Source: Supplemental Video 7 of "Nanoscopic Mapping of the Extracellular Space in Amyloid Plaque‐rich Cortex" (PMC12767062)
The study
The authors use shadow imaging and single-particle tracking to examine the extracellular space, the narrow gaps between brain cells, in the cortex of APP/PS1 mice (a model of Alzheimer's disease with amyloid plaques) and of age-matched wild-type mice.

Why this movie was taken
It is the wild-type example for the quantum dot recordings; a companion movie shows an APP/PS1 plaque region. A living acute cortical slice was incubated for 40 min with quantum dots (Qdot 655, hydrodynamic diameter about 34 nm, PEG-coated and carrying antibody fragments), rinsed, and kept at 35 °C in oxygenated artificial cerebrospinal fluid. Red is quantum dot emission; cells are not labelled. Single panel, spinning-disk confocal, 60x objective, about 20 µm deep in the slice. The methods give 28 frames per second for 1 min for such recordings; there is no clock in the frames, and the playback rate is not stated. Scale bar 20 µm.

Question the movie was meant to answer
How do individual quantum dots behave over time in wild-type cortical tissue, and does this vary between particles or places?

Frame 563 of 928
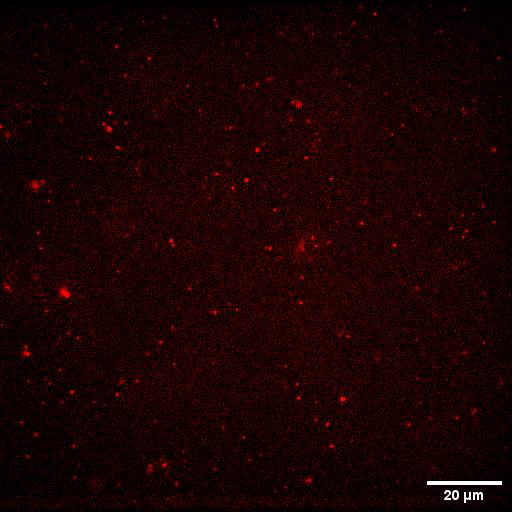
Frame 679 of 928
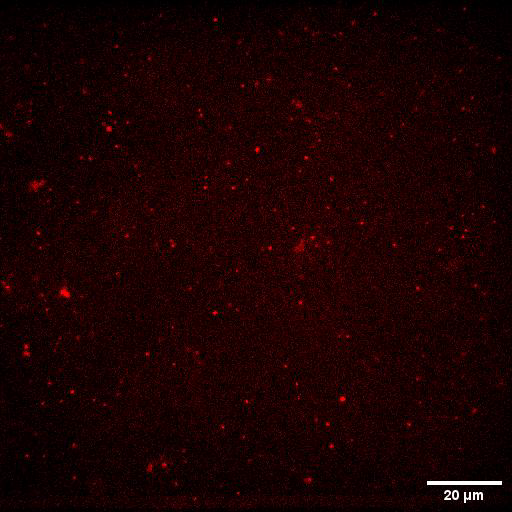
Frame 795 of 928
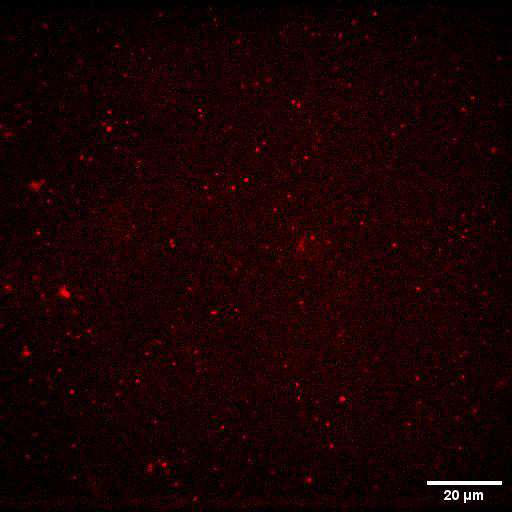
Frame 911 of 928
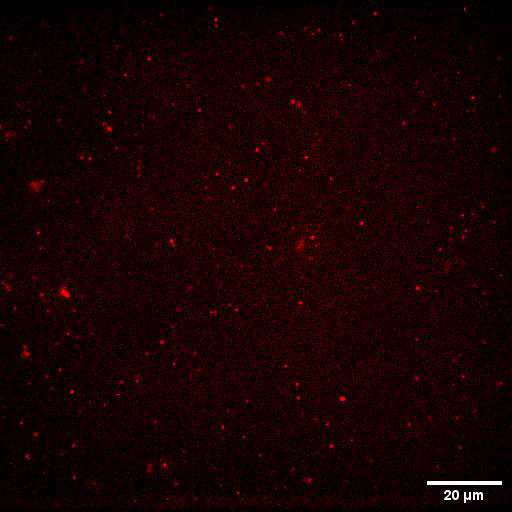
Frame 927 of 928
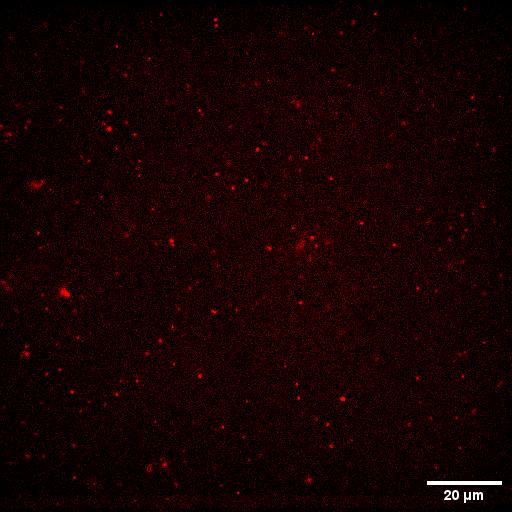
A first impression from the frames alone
A bright quantum dot moves fast, yet stays for many seconds in a territory a few micrometres wide. Frames: a bright dot is seen repeatedly at different places in the same territory (for example frames 635, 662, 715, 741, 847 and 927). Tracking in the notes gives a range of about 5-7 µm and a final run of about 4.3 µm in about 0.4 s, while nearby dots stay still. Known: a gap tens of nanometres wide should slow a 34 nm particle strongly. Inference: fast local motion with long retention suggests a roomy compartment with few exits, such as an expanded extracellular pocket, a perivascular space, the inside of a cell, or a hole left by a damaged process. The territory is far larger than a typical gap, so in wild-type tissue it deserves an explanation.

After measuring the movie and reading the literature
A fast particle kept within a brain-tissue pocket
At one spot in one healthy mouse brain slice, a glowing nanoparticle moved about eighty times faster than is typical in these recordings yet reappeared seven times within a patch about 7 by 3 micrometres over eleven seconds, possibly inside a fluid-filled space or an opened cell.

What cannot be tested comes first: cells are unlabelled, the dot is unseen for seconds between bouts, and the true frame rate is unknown. So the cause is open.

The observation holds at one site in one movie. Below and left of centre, a bright quantum dot appears in seven short bouts between frames 613 and 927, always inside one oblique patch. The patch measures 6.7 by 3.2 µm (4 SD) and is filled. In 12 consecutive steps the median jump is 0.93 µm, and 5 exceed 1 µm. At 28 frames per second, D is about 3.6 µm2/s, a fifth of water and eighty times the paper's wild-type median of 0.045.

The site stands out in its field. Nine of 14 bright fast pairs fall in this spot, under 1% of the area; the other five, at two sites, have steps of 0.5-0.8 µm. At a lower threshold the split is 11 and 11, so dimmer or slower lively dots exist elsewhere.

A free walker with these steps would rarely stay so compact (P 0.006), but this assumes that all bouts are one dot, and at D of 1 or below P rises to 0.16 or more. A boundary is likely, not shown.

The first reader missed the history. Dots were here at frames 49-75 and, singly, at 157, 163 and 311. At frame 63 one was here and another in a second patch 14 µm away. Once, a dot seen leaving that patch followed a thin line to the territory's edge by frames 551-565. It was dimmer than the late dot, so the link is weak. This partly meets the reader's refutation test: more than one particle is involved. Reuse of the footprint still favours a shared space with an entrance.

At 20 µm depth in an acute slice, an opened cell, swollen process or slicing void is the ordinary answer; a sister study tracked at 30-50 µm to avoid damaged layers. Background inside equals that outside, so no compartment is visible.

The APP/PS1 movie has patches of similar extent but not this speed; the in vivo movie was too noisy. The source paper pools trajectories and describes no such event in what was read; Fig 5b has a thin fast tail. Channel-and-pool geometry is published at about 0.2 µm (PMC7351768). What is left as new is one larger, faster site of unknown identity. Shadow imaging of the same field would decide.

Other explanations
(1) Micrometre-scale extracellular pool or perivascular pocket, about 20%. For: 1 thin-line arrival from a second patch. Against: reported pools are about 0.2 µm wide; no vessel visible.
(2) Several unrelated dots in one well-supplied plane with no shared boundary, about 20%. For: at least two particles, brightness differs between early and late bouts, lively dots elsewhere (11 of 22 fast pairs at threshold 55). Against: 9 of 14 bright fast pairs in under 1% of the area.
(3) Transport inside a living cell, about 6%. Against: about 0.9 µm per 71 ms without persistent direction. In a sister study an endocytosis blocker did not change trajectories; this bears on most dots, not on this one.
(4) Dot bound to a cell surface, about 6%. Against: D above usual membrane diffusion (established knowledge), filled footprint.
(5) Codec, stage or focus artefact, about 3%: bright still dots stay put.

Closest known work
Nearest: PMC7351768 (opened, passages): nanotube tracking in mouse substantia nigra slices finds channels joined by pools, some tracks spanning several µm and others staying in one domain. Same: retention in a domain, travel along channels. Differs: pools about 200 nm wide and motion hindered more than 10-fold (0.026 of reference). Left as new: one wild-type cortical site about ten times wider with motion within a factor of ~5 of water, if it is extracellular, which is untested.
PMC10242443 (opened, passages): quantum dots in hippocampal slices, heterogeneous confinement, a 9,000-frame track crossing strata, tracked at 30-50 µm to avoid damaged layers. No fast dot in a micrometre pocket in the passages read.
PMC12767062 (source, opened): heterogeneous local D and width; nothing at this scale and speed.
PMC6242982 (search hit only): particle tracking in perivascular spaces in vivo, pulsatile flow.

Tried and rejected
A low threshold (12) gave noise detections. The first territory MSD mixed in residents and unlike pairs and inflated lag-2 MSD to 3.6 µm2; peaks >70 gave about 1.0 µm2. Two movers in one frame inside the territory: only frames 669 and 671, both weak, not decisive. Earlier comparison with a single still dot (step 0.054 µm) was too favourable; over six still dots, dim ones jitter up to 0.38 µm, though the territory dot is bright. Field control at the lower threshold weakens uniqueness (11 inside, 11 outside). Background contrast inside against around: none (30, 29), while a dark hole beside the path reads 23; not interpretable. Rg at (42,364) and (108,136) includes neighbouring static dots and is not motion. Video 8 was too noisy to use.

